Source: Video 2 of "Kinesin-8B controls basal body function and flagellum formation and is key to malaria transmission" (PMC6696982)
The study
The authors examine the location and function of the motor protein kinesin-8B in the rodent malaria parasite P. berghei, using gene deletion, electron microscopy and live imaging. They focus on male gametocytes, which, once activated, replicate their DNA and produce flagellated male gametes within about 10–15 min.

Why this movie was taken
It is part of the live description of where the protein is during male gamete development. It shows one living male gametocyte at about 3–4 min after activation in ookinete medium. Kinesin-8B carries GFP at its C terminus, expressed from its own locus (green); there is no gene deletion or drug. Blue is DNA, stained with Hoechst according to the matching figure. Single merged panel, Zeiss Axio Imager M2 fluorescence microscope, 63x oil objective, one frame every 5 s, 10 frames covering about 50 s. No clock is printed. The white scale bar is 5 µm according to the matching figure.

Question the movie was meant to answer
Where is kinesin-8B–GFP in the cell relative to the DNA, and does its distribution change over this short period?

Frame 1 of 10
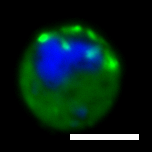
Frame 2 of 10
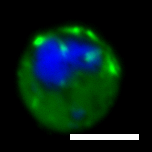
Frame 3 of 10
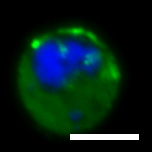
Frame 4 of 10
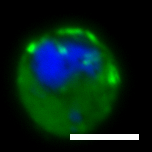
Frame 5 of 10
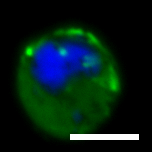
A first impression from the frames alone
Inner and cap arms lengthen with nearly fixed tips while their bases retreat; flank arms advance at the tip. Seen: the bright end of the cleft arm stays nearly fixed relative to the DNA while the arm grows from about 1.0 to 2.1 µm. The facing outer ends of the cap streaks also stay near the cap, while both flank tips travel far around the rim. So much of the cleft and cap extension appears at the base end, as the two origins part from about 3.7 to 5.5 µm. Each origin therefore moves about 0.02 µm/s if they share the motion equally, close to the 0.02-0.03 µm/s lengthening of the arms. Inference: growth at the plus end and backward movement of the basal bodies may nearly cancel for arms pointing inward and add for arms pointing outward. More speculatively, inward-pointing axonemes held by the DNA groove or meeting under the cap may push the two tetrads apart. Linked spindle poles pulling or sliding the tetrads apart would look the same. The near match of rates could be chance.

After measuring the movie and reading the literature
Malaria flagella lengthen while their bases move apart
In one living malaria male cell, three growing flagella that point inward or toward each other keep their tips nearly still while their bases move back, whereas two pointing outward sweep around the cell.

What cannot be tested here comes first: there is no basal-body, tubulin or spindle marker, no perturbation and no depth, so the cause of the motion is inferred. The pattern is seen in one cell of two filmed.

An activated malaria male builds eight flagellar axonemes in its cytoplasm while two groups of four basal bodies move apart round the nucleus. In Video 2, 3 of 3 arms named by the first reader have slow tips relative to the DNA (0.30, 0.22 and 0.27 µm in 45 s), whereas 2 of 2 flank tips travel 1.95 and 2.62 µm. A fourth inward arm is intermediate, 0.65 µm. The cleft arm doubles from 1.02 to 2.15 µm while the origins part from 3.45 to 5.60 µm. Most of the cleft extension is at its base: 78-80% with DNA centroids, 64% if rotation is fitted, 43% uncorrected. Rotation also raises the right cap end to 0.76 µm. The contrast is robust; strict fixity is not.

The plain reading is that tetrads separate while axonemes lengthen in every direction. Lengthening rates overlap for inward and cap arms (0.020-0.034 µm/s) and flank arms (0.017-0.025), so inward arms show no sign of resistance. Near-cancellation looks like a coincidence of similar speeds: separation slows from 0.057 to 0.035 µm/s while cleft growth rises from 0.020 to 0.030.

Pushing by inward axonemes is not supported. The gap between cap arms widens to about 1.1 µm. In Video 1, tetrads separate at 0.030-0.035 µm/s while facing tips are carried apart from 1.02 to 1.97 µm, so the slow-tip pattern repeats in 0 of 1 other movie. In favour of a minor push, separation is faster in Video 2, where arms are longer. Published mutants favour nuclear-pole coupling: axonemes elongate while basal bodies clump without SUN1, and tetrads with no spindle between them stay close without SRPK1. Both mutants have broader defects.

The source paper reports foci separating and fibres emerging and prints both movies as stills, but plots no tip or base motion. The nearest work in this parasite images SAS4 with kinesin-8B; the nearest mechanical idea is a fixed-tip flagellum in Trypanosoma brucei. What remains new is a tip/base split in a single cell.

Verdict: a real contrast, most simply explained by two known motions. 3D imaging with SAS4 and spindle markers would test it.

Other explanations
1) Inward axonemes held in the DNA groove or meeting under the cap push tetrads apart. For: slow cleft tip; separation is faster in Video 2 with longer arms (0.048) than in Video 1 (0.030-0.035), which is compatible with some push; a fixed-tip push is proposed in Trypanosoma brucei (PMC1857822). Against: cap gap widens; inward arms do not lengthen more slowly; separation slows while cleft growth speeds up; in Video 1 asters separate with facing tips 1-2 µm apart and both carried backwards; SUN1 mutants. Not excluded as a minor contribution. About 8% as main driver.
2) Rolling, focus drift or change of cell shape. For: up to 10° fitted rotation, 10 px drift, cell elongation, one plane. Against: both flanks move the same way, which pure in-plane rotation would not give; frame-free distances change; contrast survives five DNA registrations. About 10% as main cause; certainly adds error.
3) Kinesin-8B redistributes on already assembled axonemes, so streak ends are not axoneme ends. For: no live tubulin. Against: it colocalises with tubulin in fixed cells (Fig 3B). About 7%.

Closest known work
Nearest by system: PMC9098390 (opened): SAS4 and kinesin-8B imaged live; tetrads separate, then axonemes emerge. Same: separation and growth. Left as new: splitting arm extension into tip and base parts and its dependence on arm direction, in one cell.
Nearest by mechanism: PMC1857822 (opened): T. brucei flagellum with a fixed tip connector, growth proposed to push the basal body. Different: anchored structure, another organism.
PMC6696982 (source, opened): same cell, no kinematics.
PMC8789139 (opened): basal bodies moved with intranuclear bodies; fixed cells.
PMC12092005 (opened): axoneme growth without basal-body separation.
PMC10499817 (opened): live ARK2 spindle with kinesin-8B. PMC7340582 (opened): live NDC80 bridge. PMC10719364 (opened): opposite axoneme coiling, late fixed cells. PMC8853644 (opened): live P. falciparum axonemes. No tip/base split in the passages read.
PMC9669022, PMC4519137: search hits only, not opened.

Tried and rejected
Vector-sum 'agreement' of flank tip speeds was first treated as support and is withdrawn: it is an identity. A first rigid registration ('rigid' column) failed to move from zero and is discarded; a check replaces it. Video 1 left-origin ridge apex jumped onto a fourth, defocused focus, so separation was rechecked with focus centroids. One Video 1 facing arm shows no growth by centroid distance (-0.0005 µm/s) but lengthens 0.37 to 0.69 µm by ridge, so no claim is made from it. Left cap brightness peak jumps, so half-maximum ends were used; right cap frame 1 length dropped (unstable route start). Rejected: contact pushing under the cap; pure in-plane rotation.

